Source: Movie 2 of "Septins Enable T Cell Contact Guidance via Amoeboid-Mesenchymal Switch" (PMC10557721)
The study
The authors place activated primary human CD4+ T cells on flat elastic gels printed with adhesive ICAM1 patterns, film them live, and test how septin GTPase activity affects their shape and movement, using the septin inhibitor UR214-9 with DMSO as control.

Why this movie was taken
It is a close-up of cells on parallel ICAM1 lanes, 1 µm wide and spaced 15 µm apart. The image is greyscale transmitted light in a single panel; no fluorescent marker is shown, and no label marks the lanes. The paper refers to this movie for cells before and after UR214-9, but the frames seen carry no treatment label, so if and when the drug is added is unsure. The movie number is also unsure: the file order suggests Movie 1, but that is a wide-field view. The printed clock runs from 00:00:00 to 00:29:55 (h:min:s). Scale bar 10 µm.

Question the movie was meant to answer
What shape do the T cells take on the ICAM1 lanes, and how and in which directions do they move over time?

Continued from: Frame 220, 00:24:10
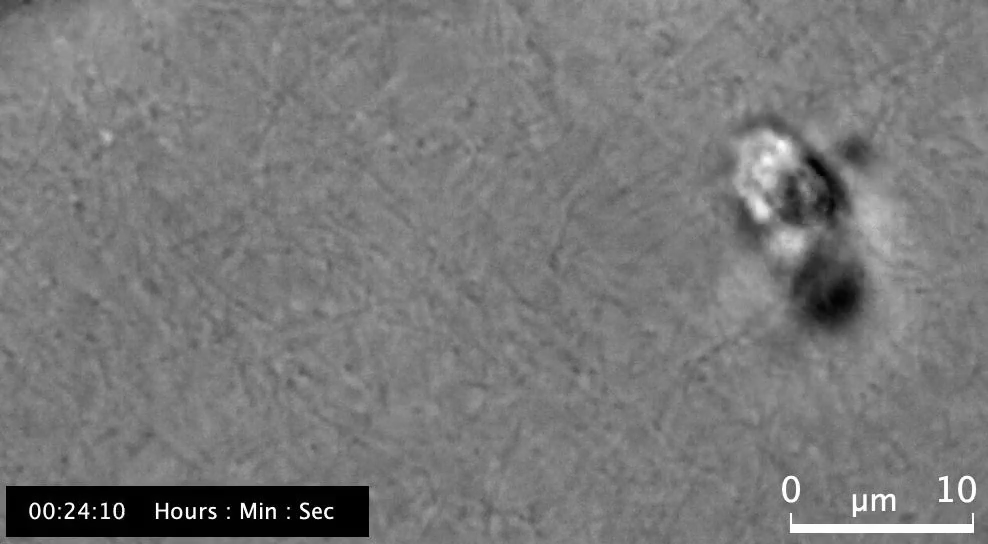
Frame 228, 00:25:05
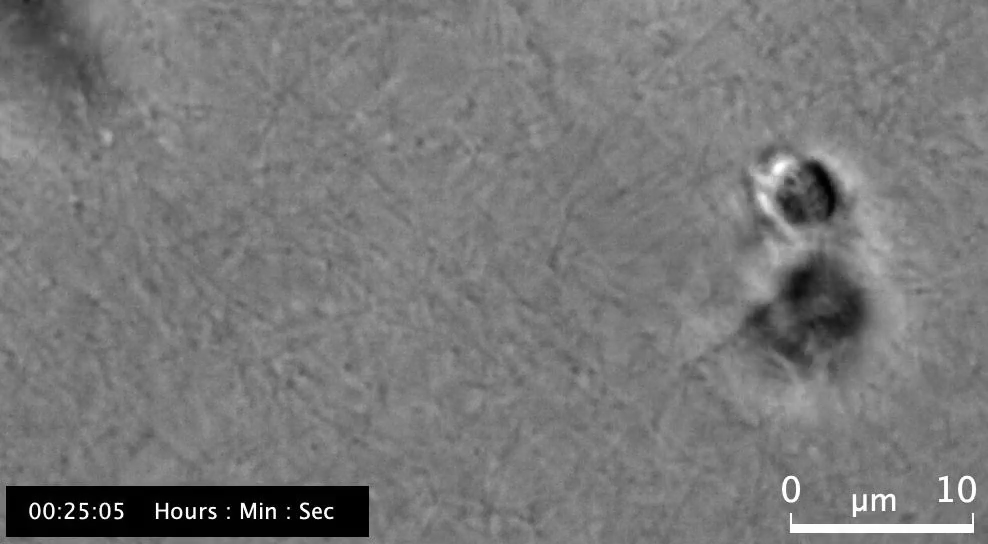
The T cell is turning its new lobe into the main front and emptying the old granular mass into it at the same time. The lobe widens from about 4 to 7 µm by 24:45, mostly by spreading to one side. Over the same half-minute the mass's visible area falls by nearly a quarter, and it goes on falling more slowly afterward. Its far edge draws in by roughly 1.5 µm over the interval, with the largest step around 24:35–24:50, leaving a compact ringed remnant. Filling and emptying together suggest that myosin II contraction is pushing contents through the narrow neck, with no clear sign that protrusion came first; out-of-focus height changes could exaggerate the lobe's growth.

The lobe's spreading side becomes ragged and pointed by 24:55, with finer folds at 25:05, and the point meets the end of a straight fibre already visible in the matrix. That weakens the idea of a simple bleb and favours actin-driven spreading, perhaps with a grip on the fibre. The mass now looks like a rear rather than a lasting anchor. The opposite, knob-like protrusion is gone by 24:30.

A blurred dark body entering far from this cell from about 24:50 is probably another motile cell.

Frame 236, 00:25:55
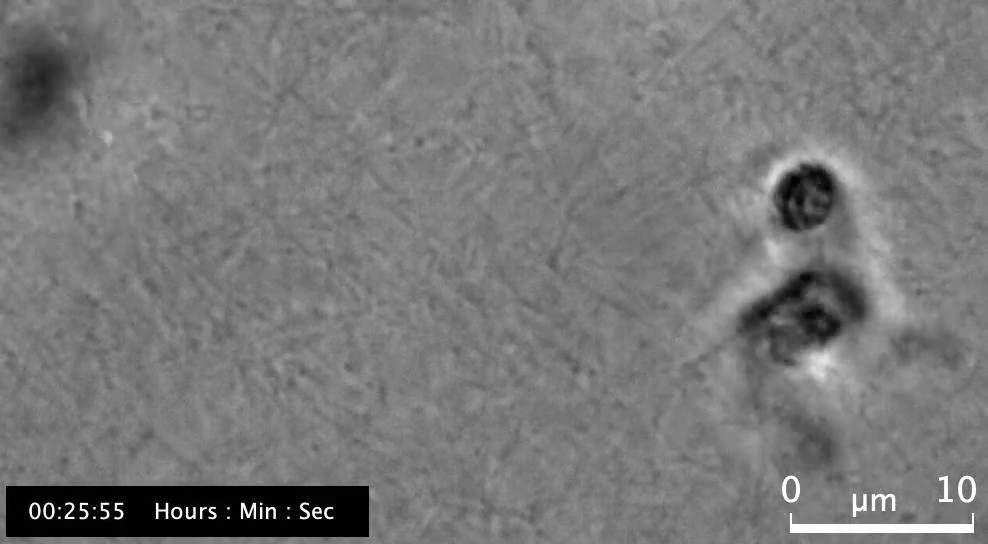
The T cell is again testing several directions in quick succession while its body stays where it is. The pointed side of the new lobe sends out a finger with a blurred knob at its tip, running along the straight fibre that meets the lobe there. It reaches about 4 µm by 25:25, fades from 25:35 and is gone by 25:50, leaving the fibre in place, so the fibre probably guided the probe without holding it. As it withdraws, a faint lobe appears on the opposite side at 25:35, and by 25:45–25:50 another lies 3–4 µm ahead of the body. Such rapid turnover suggests actin-driven or bleb-like protrusions probing the surrounding matrix, some of them at other depths.

The main lobe barely advances but sharpens into a dark, curved rim around a granular interior, so its contents or height have probably rearranged. The old rear loses its side folds by about 25:35 and becomes a 3.5 µm ball that neither moves nor shrinks further. Emptying has therefore stalled, and cortical tension has probably rounded this segment while it remains held or stuck behind a narrow gap.

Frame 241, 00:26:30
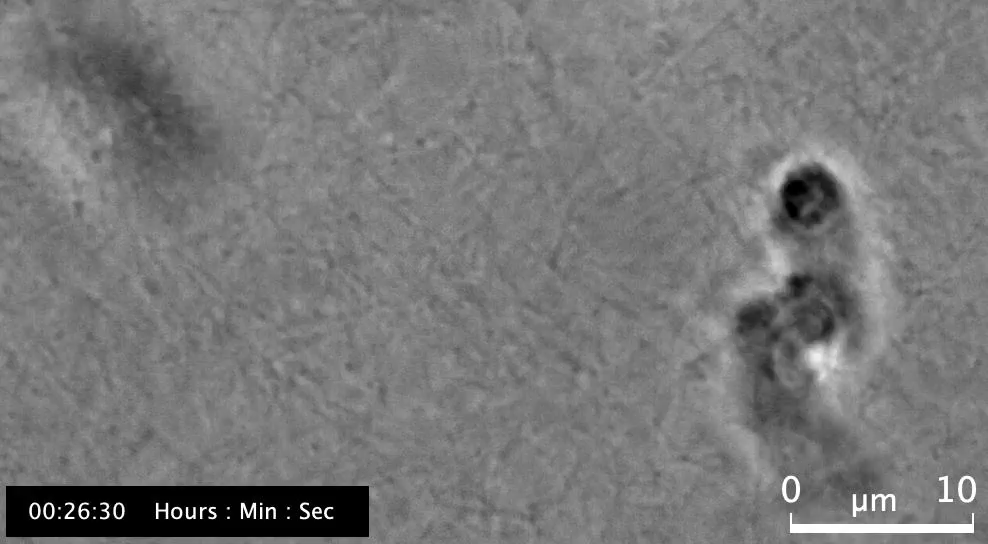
The T cell commits to the protrusion opposite its held rear and starts loading it from the main lobe. The competing side lobe is gone by 26:10, while the blurred lobe ahead joins the body as a continuous extension. Its tip advances quickly until about 26:10 and then slows. Its base widens and darkens by 26:30, consistent with protrusion first and cytoplasmic filling afterward, probably driven by cortical contraction. The tip remains blurred, so it is probably heading into the matrix at another depth, and what it holds there cannot be seen.

The main lobe's curved rim breaks into two rounded compartments separated by a cleft, with the formerly pointed corner, where the straight fibre meets the cell, drawn into a knob. Uneven myosin II contraction, membrane folding or pressure from fibres could produce this. The rear ball barely moves or shrinks, strengthening the idea that it is held.

The distant out-of-focus cell bends and advances several micrometres in 35 s, travelling much faster than the focused cell's body and confirming that it is motile.

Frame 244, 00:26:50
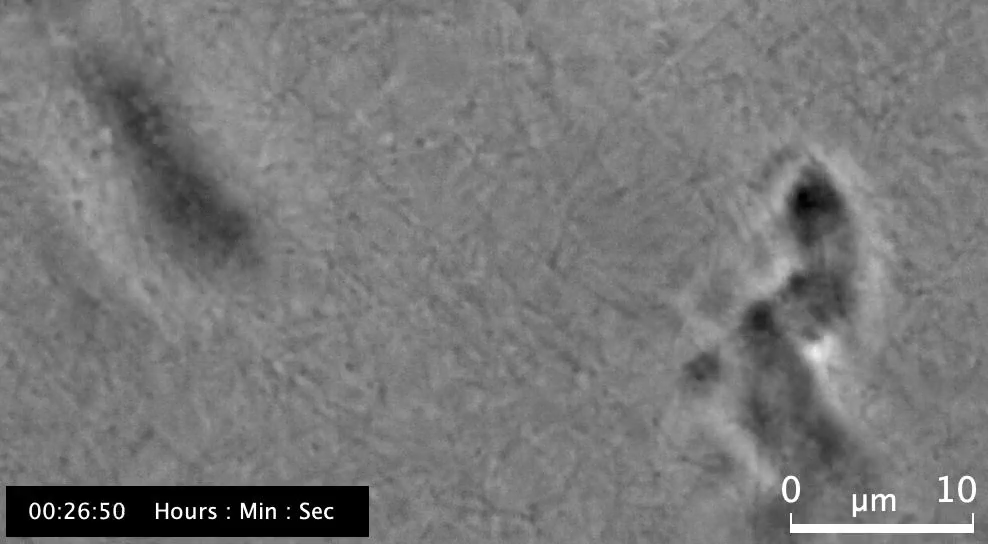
The T cell restarts the emptying of its rear while it fills its chosen front. The rear ball, which had stalled, becomes a teardrop by 26:50. Its outer tip stays put as its inner side stretches toward the body and the neck between them darkens. Myosin II contraction is probably pushing contents through while the tip remains attached, though the rear's loss of focus could mean its height has changed.

Ahead, the blurred extension thickens into a continuous column by 26:45, supporting protrusion first and filling second. The main lobe's ringed compartment fades, perhaps as contents move on. A small dark spot stands 3–4 µm beside the shrunken knob by 26:45, probably the tip of a protrusion whose stalk is out of focus; a fragment is also possible.

The distant cell's leading end advances roughly 4–5 µm in 20 s, and the cell draws into a narrower streak. Being out of focus, it is probably not crawling in this cell's plane.

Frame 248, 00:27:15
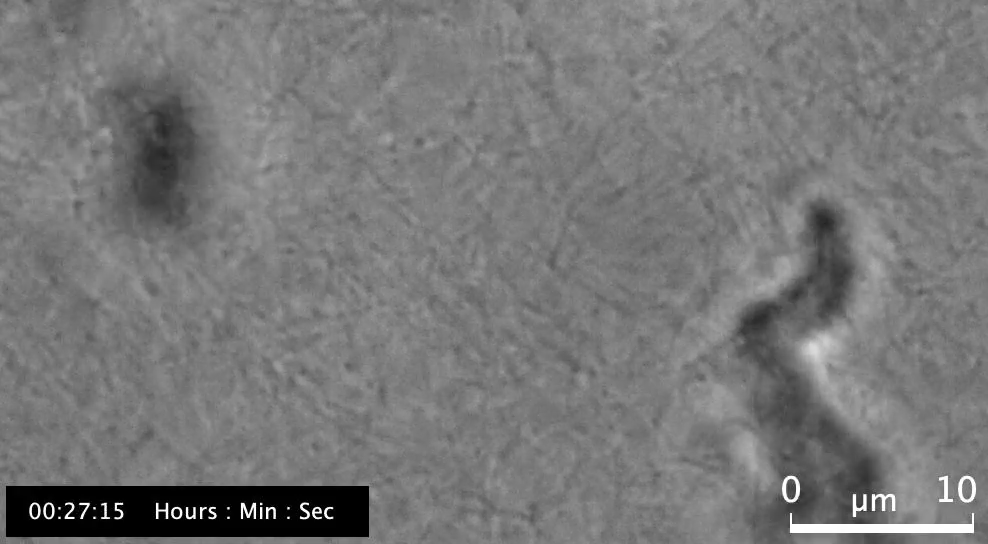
The T cell empties its rear into the chosen front and now lets the rear tip go. Between 26:55 and 27:05 the teardrop and ringed compartment merge into a slim, curved tail, narrowing from about 3 to 2 µm. The tip, which had stayed put, draws in about 1 µm over those 10 s and about 2 µm overall by 27:15. Emptying together with retraction fits myosin II squeezing contents forward and overcoming a weakening attachment. Ahead, the column broadens and darkens on the side away from the knob, consistent with filling. The sharp bend at the knob holds where the straight fibre meets the cell, so the fibre may be an anchor, or the obstacle the cell bends around.

A stalk joining the side spot to the knob becomes visible at 27:05, confirming a protrusion rather than a fragment. It runs close to the line of the same fibre and fades by 27:15, the second probe in this direction to fail.

The distant cell shortens from roughly 14 to 8 µm and swings upright as its former leading end draws back, so its advance did not persist; tilting out of the focal plane could contribute.

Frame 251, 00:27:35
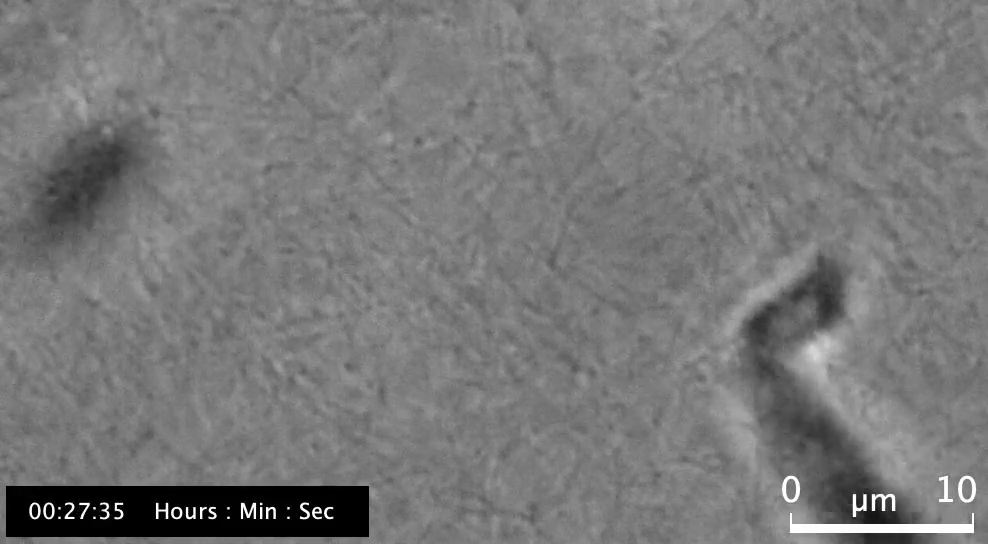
The T cell is reeling in its released rear in steps. By 27:25 the tail's end thins while its tip draws in less than 1 µm; it then retracts about 1.5 µm by 27:30 and nearly stops by 27:35. Thinning before rapid shortening fits myosin II squeezing contents out and pulling against a remaining attachment that then gives way. The short segment behind the knob gains a clearer pale centre within a dark rim, so it may be receiving those contents.

The knob bend still holds at the end of the straight fibre, supporting an anchor or a narrow passage there. Ahead of it, the column becomes straighter and smoother-edged, consistent with cytoplasm moving toward a front now out of view, whose advance cannot be judged.

The distant cell turns obliquely and shifts about 4 µm away from the focused cell, mostly before 27:30. This whole-body shift shows that its earlier shortening was not just tilting, and a change of course inside the matrix explains it.

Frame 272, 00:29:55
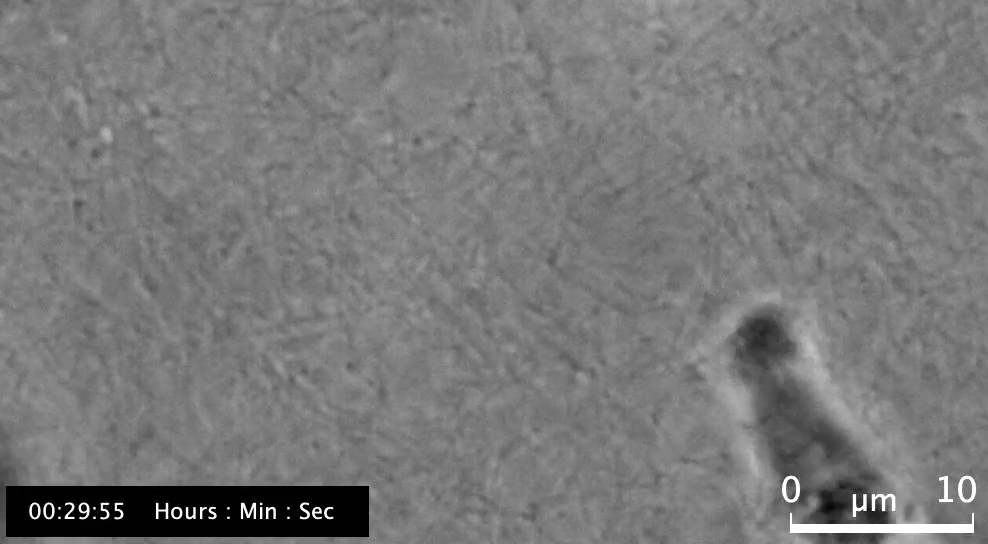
The T cell absorbs the last of its old rear and straightens into one axis, with the former bend now its trailing end. The rear segment first shortens slowly: its tip rounds by 28:05, then stays close to one place while the segment becomes a pale-centred, rounded compartment by 29:10. It changes little until 29:35, then merges into the knob by 29:55. That long hold and 20 s collapse fit myosin II tension building against a residual attachment, or against a segment caught behind a narrow gap, that finally yields.

The knob shifts only about 1 µm and rounds up, supporting an anchor or obstacle there, perhaps the fibre that meets it. Ahead of it, side bulges and a blurred lobe appear around 28:25–28:45 and are lost by 29:55. The column sharpens as it fills, with dark folds deeper in, suggesting that more of it now lies near the focal plane.

The distant cell moves steadily out of view by about 29:10. Over the whole half hour the focused cell has crossed most of the field, in steps and with repeated turns; neither lane-following nor a drug effect can be read from this movie alone.

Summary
An amoeboid T cell moves by extending several protrusions, keeping one, and squeezing its contents into it. Actin growth or blebbing probably extends the fronts, and myosin II contraction probably empties the rear, though neither is labelled. The cell starts elongated and lobed (00:00), and its rear draws toward a fixed waist while its front branches (to 04:30). A side branch becomes the new front by 07:45, and the old rear detaches by 10:25. Repeated front-splitting follows (12:05–15:30), then a sharp turn (17:35). It gathers into one compact mass by 23:30, then reverses: a new lobe grows from the end that had been its rear (24:10). It tests several directions, some along a visible fibre (25:25), then fills one column and absorbs its old rear (26:30–29:55).

By 19:45 the visible cell's centre had moved about 33 µm, near 1.7 µm per minute, in steps; it then moved only about 2.5 µm in nearly 4 min. The setting is most likely a fibrous three-dimensional gel. Fibres fill the background, motile cells pass out of focus with opposite contrast, and companion movies show T cells in collagen I.

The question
The movie answers it partly for shape and movement, and not at all for ICAM1 lanes or the drug. The cell alternates between elongated, segmented forms (00:00, 12:05, 19:45), separate rounded compartments (25:55) and a single column (29:55). A front extends, contents pass through a neck, and the rear retracts, sometimes smoothly and sometimes in jumps. Its direction changes repeatedly, including turns near 07:45, 17:35 and 24:10, so it does not follow one straight line. No lane is visible and no drug addition is marked, so this is probably a movie of cells inside a matrix, not on flat lanes.

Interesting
1. Necks and bends stay fixed while contents pass through them (04:30, 07:45, 16:30). They may mark matrix pores, adhesions or self-made contractile rings. A companion movie from the same paper shows an F-actin ring around an indented nucleus in collagen, and dendritic cells cross collagen without working integrin adhesion (PMC12307229), so pores or rings need no ICAM1. I am confident of the fixed position but not the cause. Imaging myosin II, septins and fibres together, with and without integrin block, would separate these.

2. Rears often stall, then collapse within seconds (15:10–15:25, 29:35–29:55). Tension may build until an attachment or a trapped bulky segment, perhaps the nucleus, gives way. The retreat from 15:30 to 17:35 was smooth, so this is not universal. Nuclear dye, fibre-displacement imaging and myosin inhibition would test it.

3. The cell seems to act on the matrix and be guided by it. By about 19:00, fibres on both sides had moved roughly 0.1–0.3 µm toward it in most places sampled, and two probes grew along or close to one fibre (25:25, 27:05) that ends at the later fixed bend. I am only moderately sure of the pulling, because the background pattern slowly changes through the movie, which probably means the focal depth drifts. The same drift may contribute to the cell's change from sharp (12:05) to dark and haloed (25:55), though most of that change comes within minutes and probably means that it also moved in depth. Fast three-dimensional imaging of labelled cells and fibres would settle both.

